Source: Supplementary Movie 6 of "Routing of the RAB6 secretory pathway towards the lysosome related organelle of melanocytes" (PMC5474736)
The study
The authors use cultured human and mouse pigment cells and RAB6 knockout mice to ask what the small GTPase RAB6 and its effector ELKS do in pigment cells, including in the formation of melanosomes (the pigment organelles).

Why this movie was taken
To follow a secretory cargo in live cells alongside melanosomes. The cells are MNT-1 (human pigmented melanoma line) expressing two fusion proteins. Green is NPY-Venus, neuropeptide Y, a soluble cargo known from earlier work to travel in post-Golgi RAB6-positive vesicles. Red is mCh-VAMP7, a SNARE protein used to mark melanosomes. No drug or knockdown is mentioned. Spinning-disc confocal, a single optical plane (0.3 µm), exposures 100 and 500 ms; a magnified area of the merged channels. The left part of the frame holds only labels and a clock, the right part the image. The clock runs from 00:00 to 00:16, probably min:s (units not stated); 11 frames, played at 7 frames/s. Scale bar 2 µm.

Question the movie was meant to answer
How do the NPY-Venus signals behave over time relative to VAMP7-positive melanosomes, and where is the green signal with respect to the red?

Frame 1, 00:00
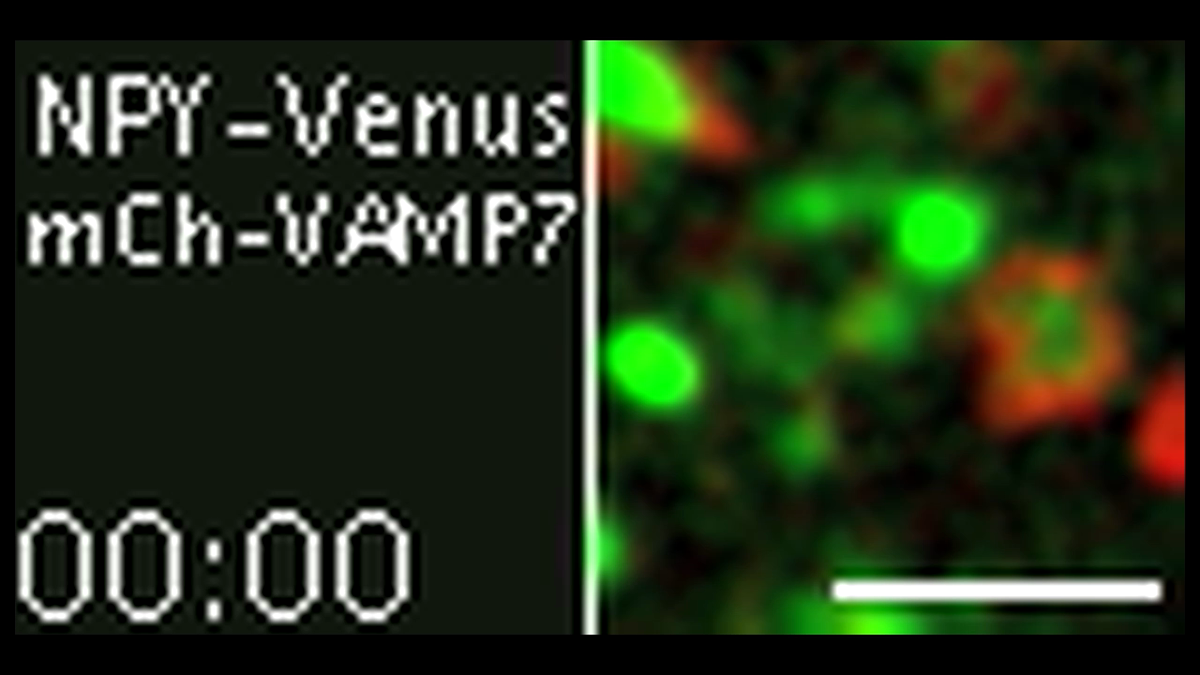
An MNT-1 pigment cell builds melanosomes by sending membrane and cargo from the Golgi and endosomes to maturing pigment organelles. NPY-Venus is soluble and rides inside post-Golgi carriers, which other work shows to be RAB6-positive and usually headed for the plasma membrane (PMC6605799). mCh-VAMP7 is a SNARE anchored in the melanosome's limiting membrane. The pair therefore separates content from container: if a carrier only touches a melanosome, NPY should stay outside the VAMP7 rim, whereas if the two fuse, NPY should enter the lumen. The movie tests whether a secretory carrier can deliver to a melanosome.

At the start, one melanosome, roughly 0.9 µm across, is cut through its middle, so VAMP7 outlines it as a ring. A compact, NPY-rich carrier lies just outside that rim, close enough to be a candidate for docking, though proximity alone does not show tethering. A fainter NPY-containing strand reaches away from it, perhaps a tubule or a neighbouring carrier. A second, much dimmer NPY body with a trace of VAMP7 sits about 0.6 µm from the rim, on the same side of the melanosome. Other NPY carriers lie farther off, one of them against another VAMP7-positive structure. The ringed melanosome already holds weak NPY in its lumen, about three times the level of the surrounding cytoplasm, whereas a brighter VAMP7 structure beside it shows none. Background or bleed-through is therefore unlikely; earlier delivery or out-of-focus cargo could explain it, and it is the baseline against which any later filling must be judged.

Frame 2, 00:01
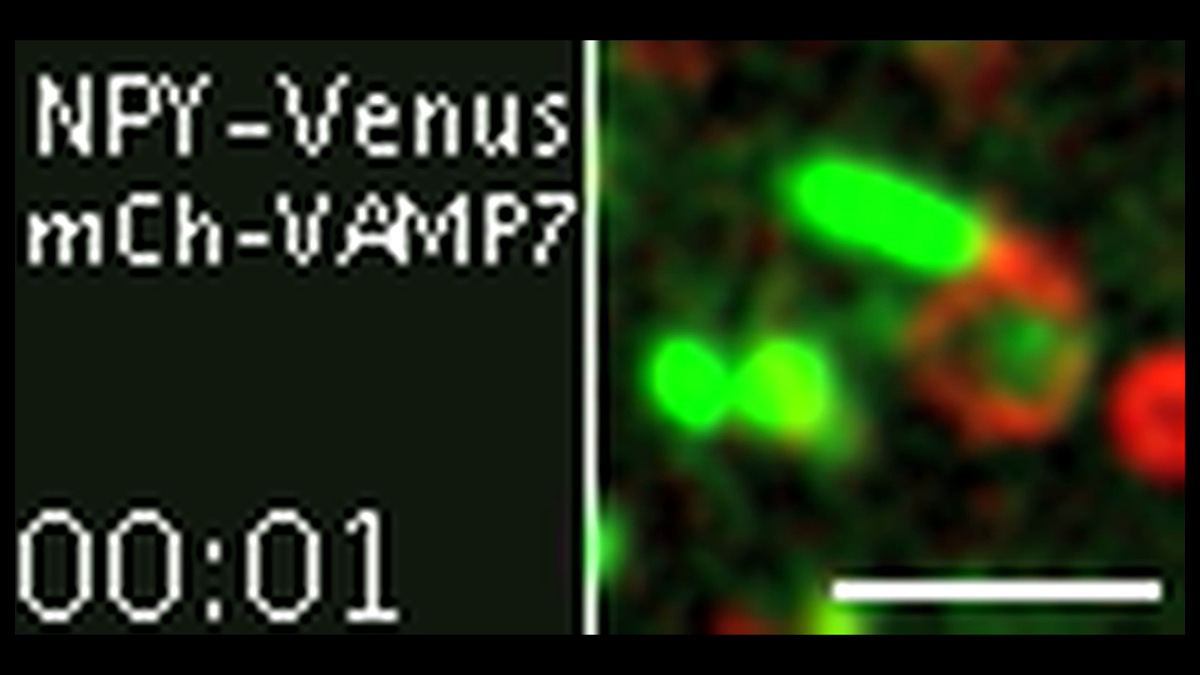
The NPY carrier and the ringed melanosome have come into apparent contact. The carrier now lies as a rod about 1.2 µm long, one end against the VAMP7 rim where the rim bulges toward it, and the melanosome itself has shifted about 0.3 µm toward the carriers' side. The rod occupies the place of the earlier compact carrier and its faint strand, so a tubular carrier may have swung into the focal plane, or two carriers may have lined up; movement during the exposure could also lengthen it. Touching is compatible with tethering, but NPY remains mostly outside the rim and the weak luminal signal is little changed in total, so nothing yet indicates fusion.

The melanosome's shift also halves its distance to the dim NPY body, which has stayed almost still and is now about 0.3 µm from the rim. Here the melanosome approaches the candidate carrier, rather than the reverse.

Elsewhere, a second NPY-rich body with some VAMP7 signal now abuts the other carrier, while the pair at the field's edge has gone. Such turnover within a second or two suggests motor-driven transport along microtubules, although identities cannot be traced across this gap.

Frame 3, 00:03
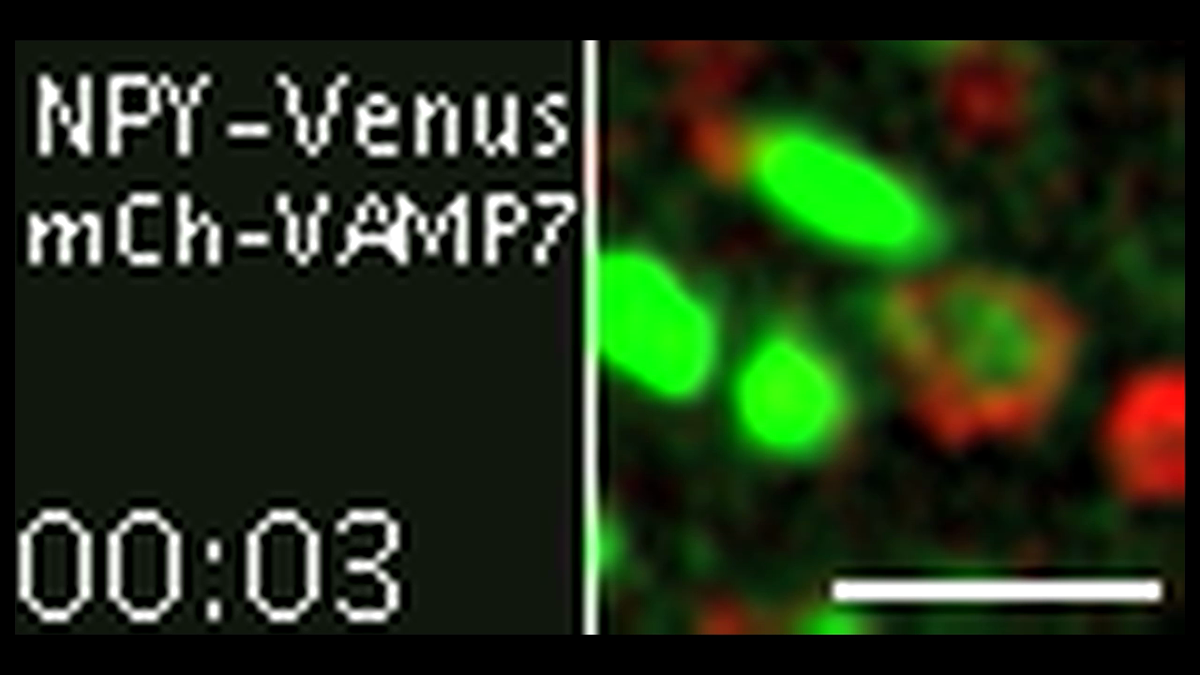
The NPY carrier and the ringed melanosome have come apart without evident fusion. The rod has withdrawn about 0.3 µm, leaving a narrow gap where it had met the VAMP7 rim, and the rim's bulge toward it is gone. That bulge may have been membrane pulled by a brief tether, or a separate small VAMP7 structure passing by. The rod remains packed with NPY, so it has not emptied, although its saturated signal would hide a small loss. Luminal NPY is still weak, perhaps slightly more spread out, and does not clearly exceed the baseline, so a brief partial transfer remains possible but unproven.

As the rod leaves, the dim NPY body takes its place as the closest candidate: the melanosome has drifted another 0.1 µm toward it, and the body, almost unmoved, now overlaps the outer edge of the VAMP7 rim. It is most likely the same structure seen since the start, not NPY newly released from the rod.

The rod's opposite end now abuts another VAMP7-positive structure, so carriers may sample several melanosomes. The two other carriers have also separated: one stays put with less VAMP7 overlap, while a larger NPY body, possibly its former neighbour, lies at the field's edge.

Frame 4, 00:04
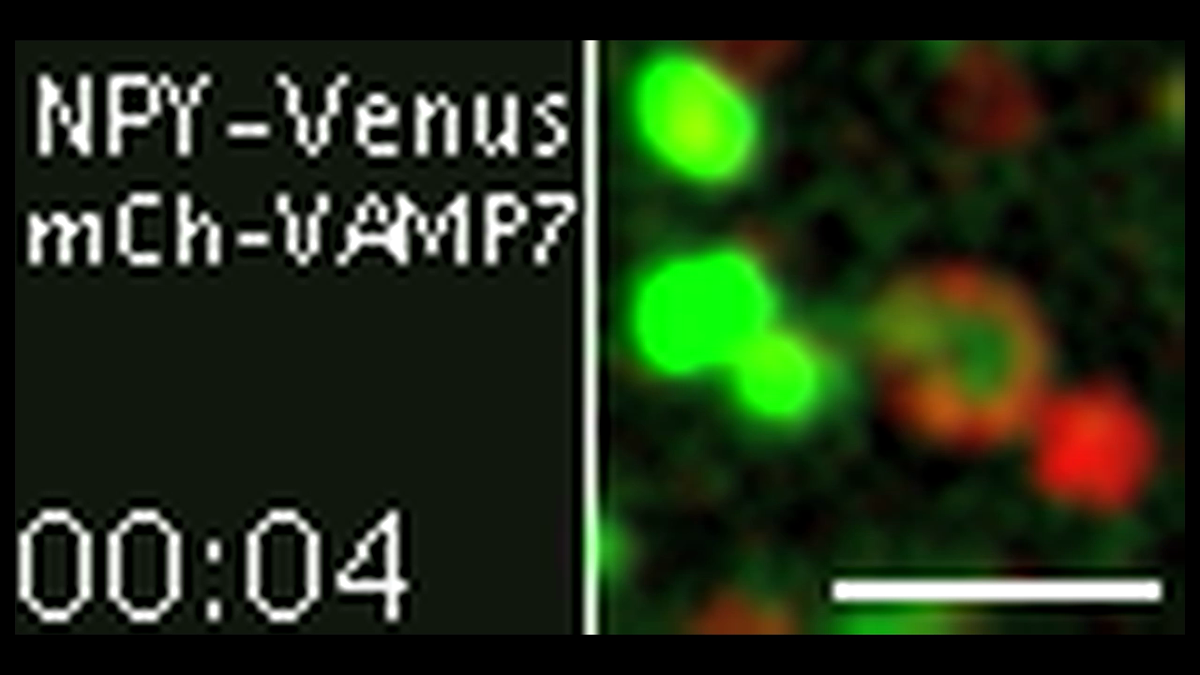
The rod-shaped carrier has apparently left the ringed melanosome for good. The most likely match is a compact NPY body now about 1 µm farther away along the rod's former axis, where the VAMP7 structure at its tip had been. At well under 1 µm/s, this fits microtubule transport, and the rounding could be a tube shortening or tilting out of the plane. VAMP7 now overlaps the body's centre, which could mean fusion, a shared carrier or simply stacking within the optical section.

The large and small NPY bodies touch again, still distinct, and a VAMP7-rich body has moved about 0.4 µm to abut the ringed melanosome.

The ringed melanosome has meanwhile met the dim NPY body fully: the body now lies on the rim itself, about 0.25 µm deeper than at 00:03, partly because the melanosome drifted onto it. Faint NPY signal bridges from it toward the nearest carrier. This could be a small docked carrier, a thin tubule, or a structure simply overlapped by the moving melanosome; luminal NPY remains at baseline, so contents have not visibly mixed.

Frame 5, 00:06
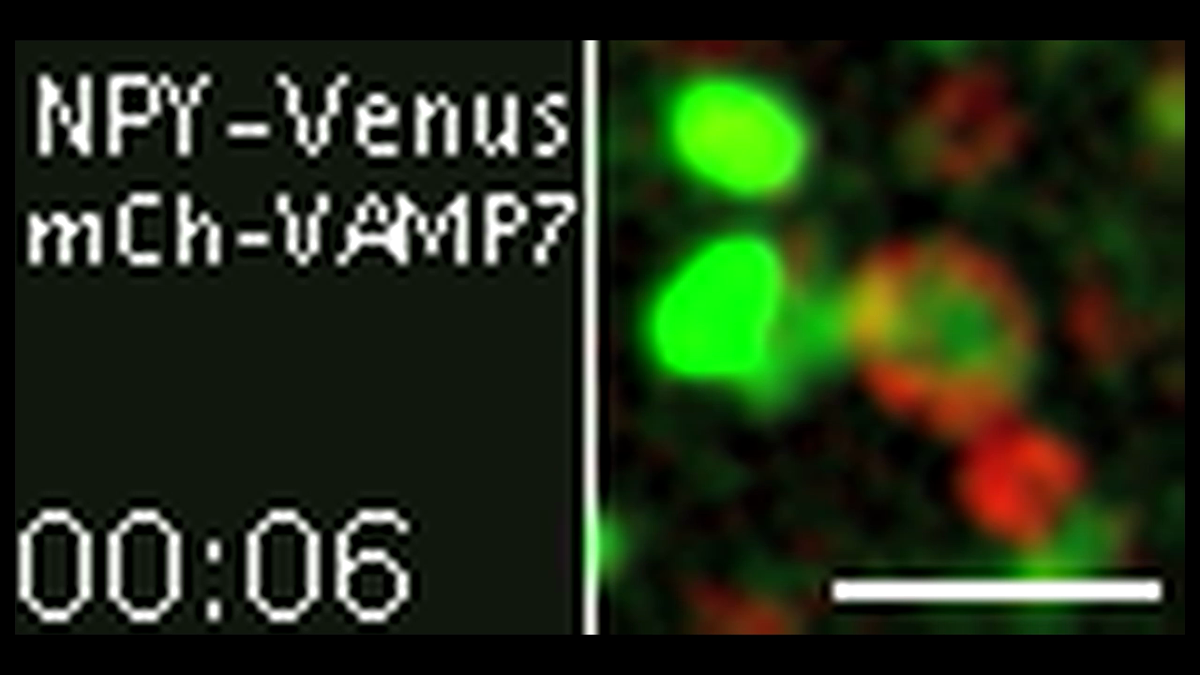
The ringed melanosome now has an apparently continuous NPY link to the carriers, the strongest candidate so far for a docked or fusing intermediate. The faint bridge at 00:04 has become a broader NPY-containing neck spanning from the large carrier to the VAMP7 rim, where the overlapping patch has brightened in both NPY and VAMP7. The neck could extend from the large carrier or be a separate small carrier or tubule lying between. The melanosome has moved about 0.2 µm toward the carriers, but it has drifted that way since 00:00, before any link existed, so the movement is no evidence of a pulling tether.

The small NPY carrier is no longer distinct. It may have stretched into the neck, merged with the large carrier or left the focal plane; its loss alone does not show that it emptied. Luminal NPY looks slightly broader and stronger, and extends toward the patch, as early content transfer would predict, but the rise is small and blur from the neck could contribute.

The VAMP7-rich neighbour now has a dimmer centre, suggesting a small melanosome cut through its middle, and another NPY carrier has appeared beside it. The compact, VAMP7-overlapping NPY body that left earlier has edged about 0.25 µm back.

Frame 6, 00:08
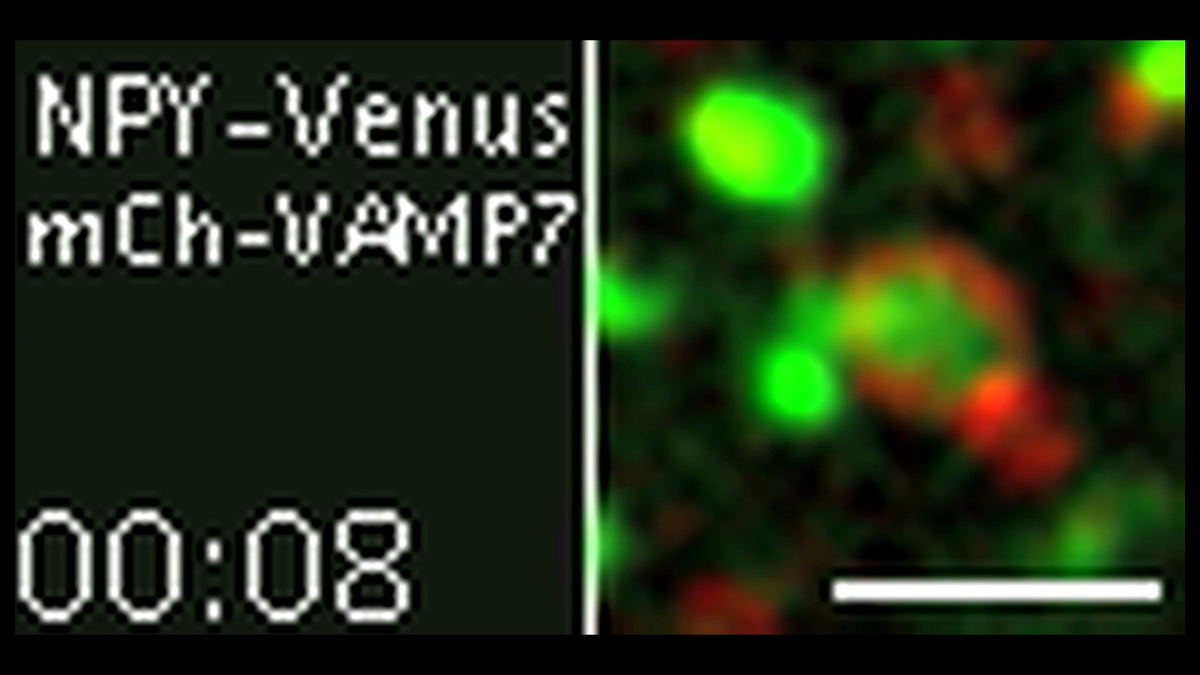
The ringed melanosome now shows the clearest sign so far of taking up NPY. Its lumen is about a third brighter above the cytoplasm than at 00:06 and more widely filled, most strongly on the side facing the carriers, where NPY runs through the VAMP7 rim into the interior. The rim keeps the same width and brightness, so a large focus change is unlikely. A fusion pore letting soluble cargo spread inward would produce this gradient, with the source side filling first. The peak, however, lies just inside the rim, near where the dim NPY body has been since the start. The melanosome may therefore be sliding over a small carrier within the optical section, so persistence matters.

The large carrier is gone from beside the melanosome, yet the NPY link to the rim remains, so the neck was probably a separate docked carrier or tubule. The large carrier probably moved outward, toward the NPY body now cut by the field's edge, though shrinkage by emptying cannot be excluded. A compact carrier, about 0.4 µm across, now sits at the link's outer end, where the faint lower lobe was; probably it is the small carrier back in focus.

The VAMP7-rich neighbour has pressed against the rim, without resolvable merging.

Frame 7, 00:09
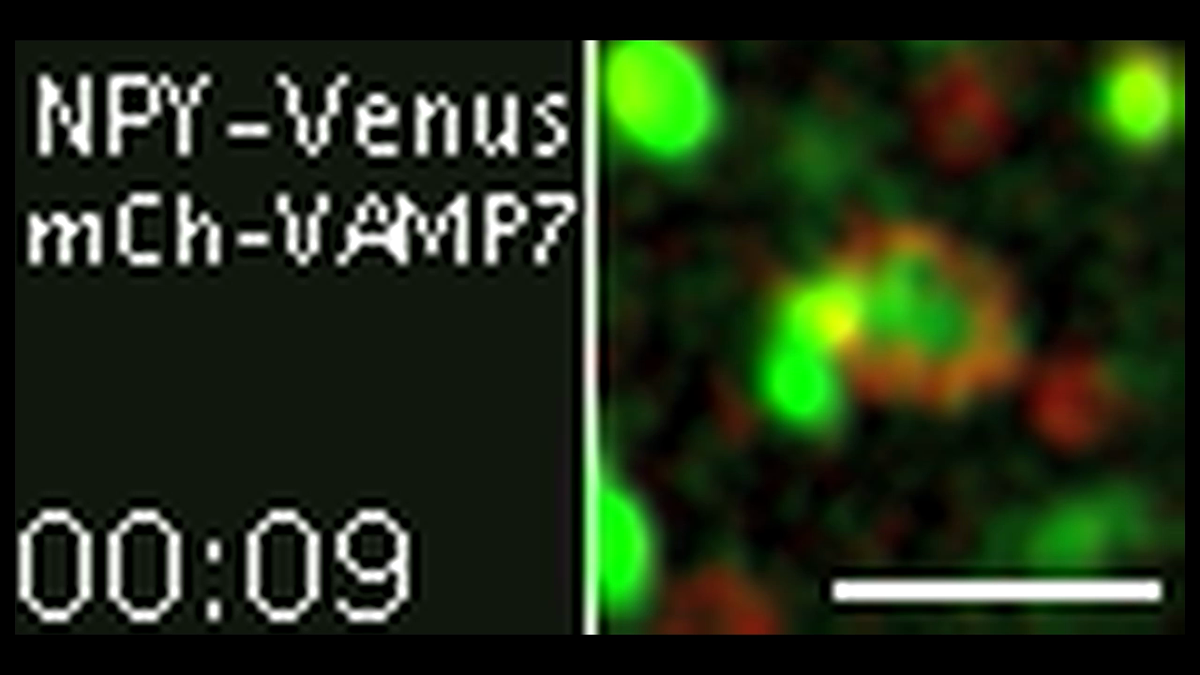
The ringed melanosome keeps its NPY-rich partner docked at the same place, and the contact has strengthened. The compact carrier stays put while the faint link brightens, so together they form a bent, tubular body about 0.8 µm long, ending on the rim. NPY may be flowing from the carrier into the neck, or the tubule may have come into better focus. VAMP7 also rises at the contact; bleed-through alone is unlikely, because the equally NPY-rich outer lobe lacks it. Local gathering of this SNARE would suit fusion, but a VAMP7-bearing carrier or retrieval tubule would look similar.

Luminal NPY persists, strongest on the carrier side, which favours real content over a passing overlap. It has risen only slightly, however, and the carrier has not visibly emptied, so any transfer is slow or partial.

The VAMP7-rich neighbour has pulled away, so that contact did not end in fusion. The large, distant NPY body, which had edged inward until 00:08, has reversed and moved about 0.6 µm outward, showing that carriers here can switch direction within a second or two.

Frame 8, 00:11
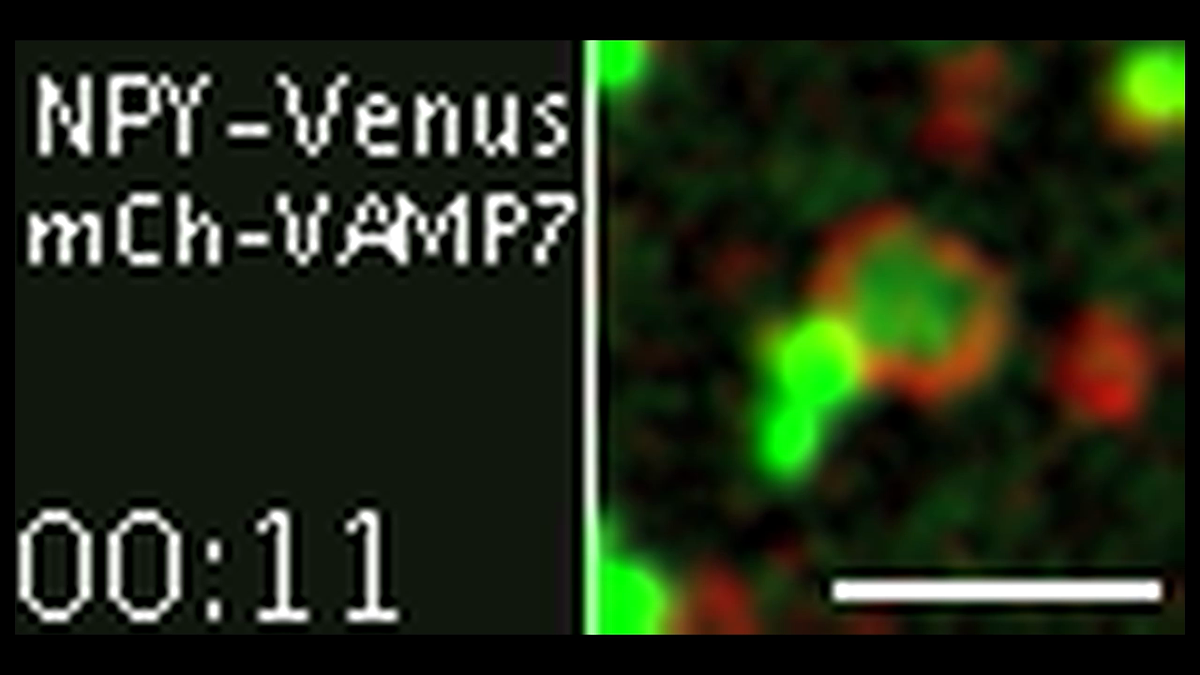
The ringed melanosome now holds NPY as spread-out content: its lumen is more even, with less of a peak on the carrier side, and the signal stays inside a clearer VAMP7 rim. Soluble cargo mixing after entry would look like this. Having lasted from 00:08 while the carriers shifted, the signal is harder to explain as a carrier lying over the melanosome, though a small focus change could also even it out. The lumen has not brightened further, so no large new delivery is evident.

The NPY-rich partner keeps contact but has slid about 0.3 µm along the rim, suggesting a mobile attachment, unless the inner lobe is the former compact carrier and the outer one a newcomer. Both lobes remain full, so any transfer was partial or came from another carrier. VAMP7 overlap has shrunk to the inner lobe's rim-facing edge, which weakens the idea of a stable SNARE cluster.

The VAMP7-rich neighbour has drifted another 0.3 µm away.

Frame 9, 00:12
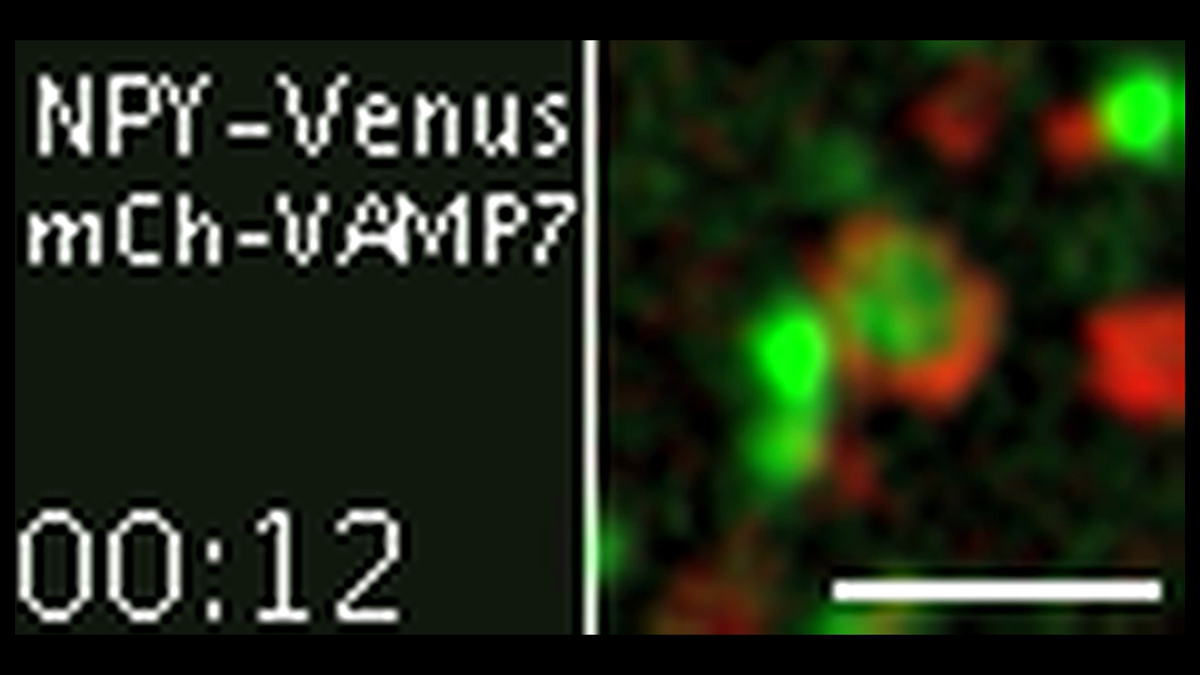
The ringed melanosome keeps its luminal NPY as the carrier loosens its contact. The NPY-rich inner lobe has shifted about 0.15 µm outward, leaving a dim gap at the rim, and its VAMP7 overlap is gone. Blur from an abutting carrier therefore cannot explain the luminal signal, which favours NPY held inside the organelle. The lumen is a little patchier and slightly stronger on the carrier side, but this is within the variation seen so far, so no new delivery is evident. The carrier remains bright, so it has not delivered all its cargo. If it supplied the lumen, the transfer was partial, as in a brief "kiss-and-run" contact, though an unseen carrier could have done so.

The outer lobe has dimmed beside a small VAMP7 structure, probably by leaving focus, although release cannot be excluded. Farther off, an NPY body that overlapped VAMP7 now sits beside a separate VAMP7 structure, so that overlap was probably stacking or transient contact. The VAMP7-rich neighbour, now larger and brighter, continues outward.

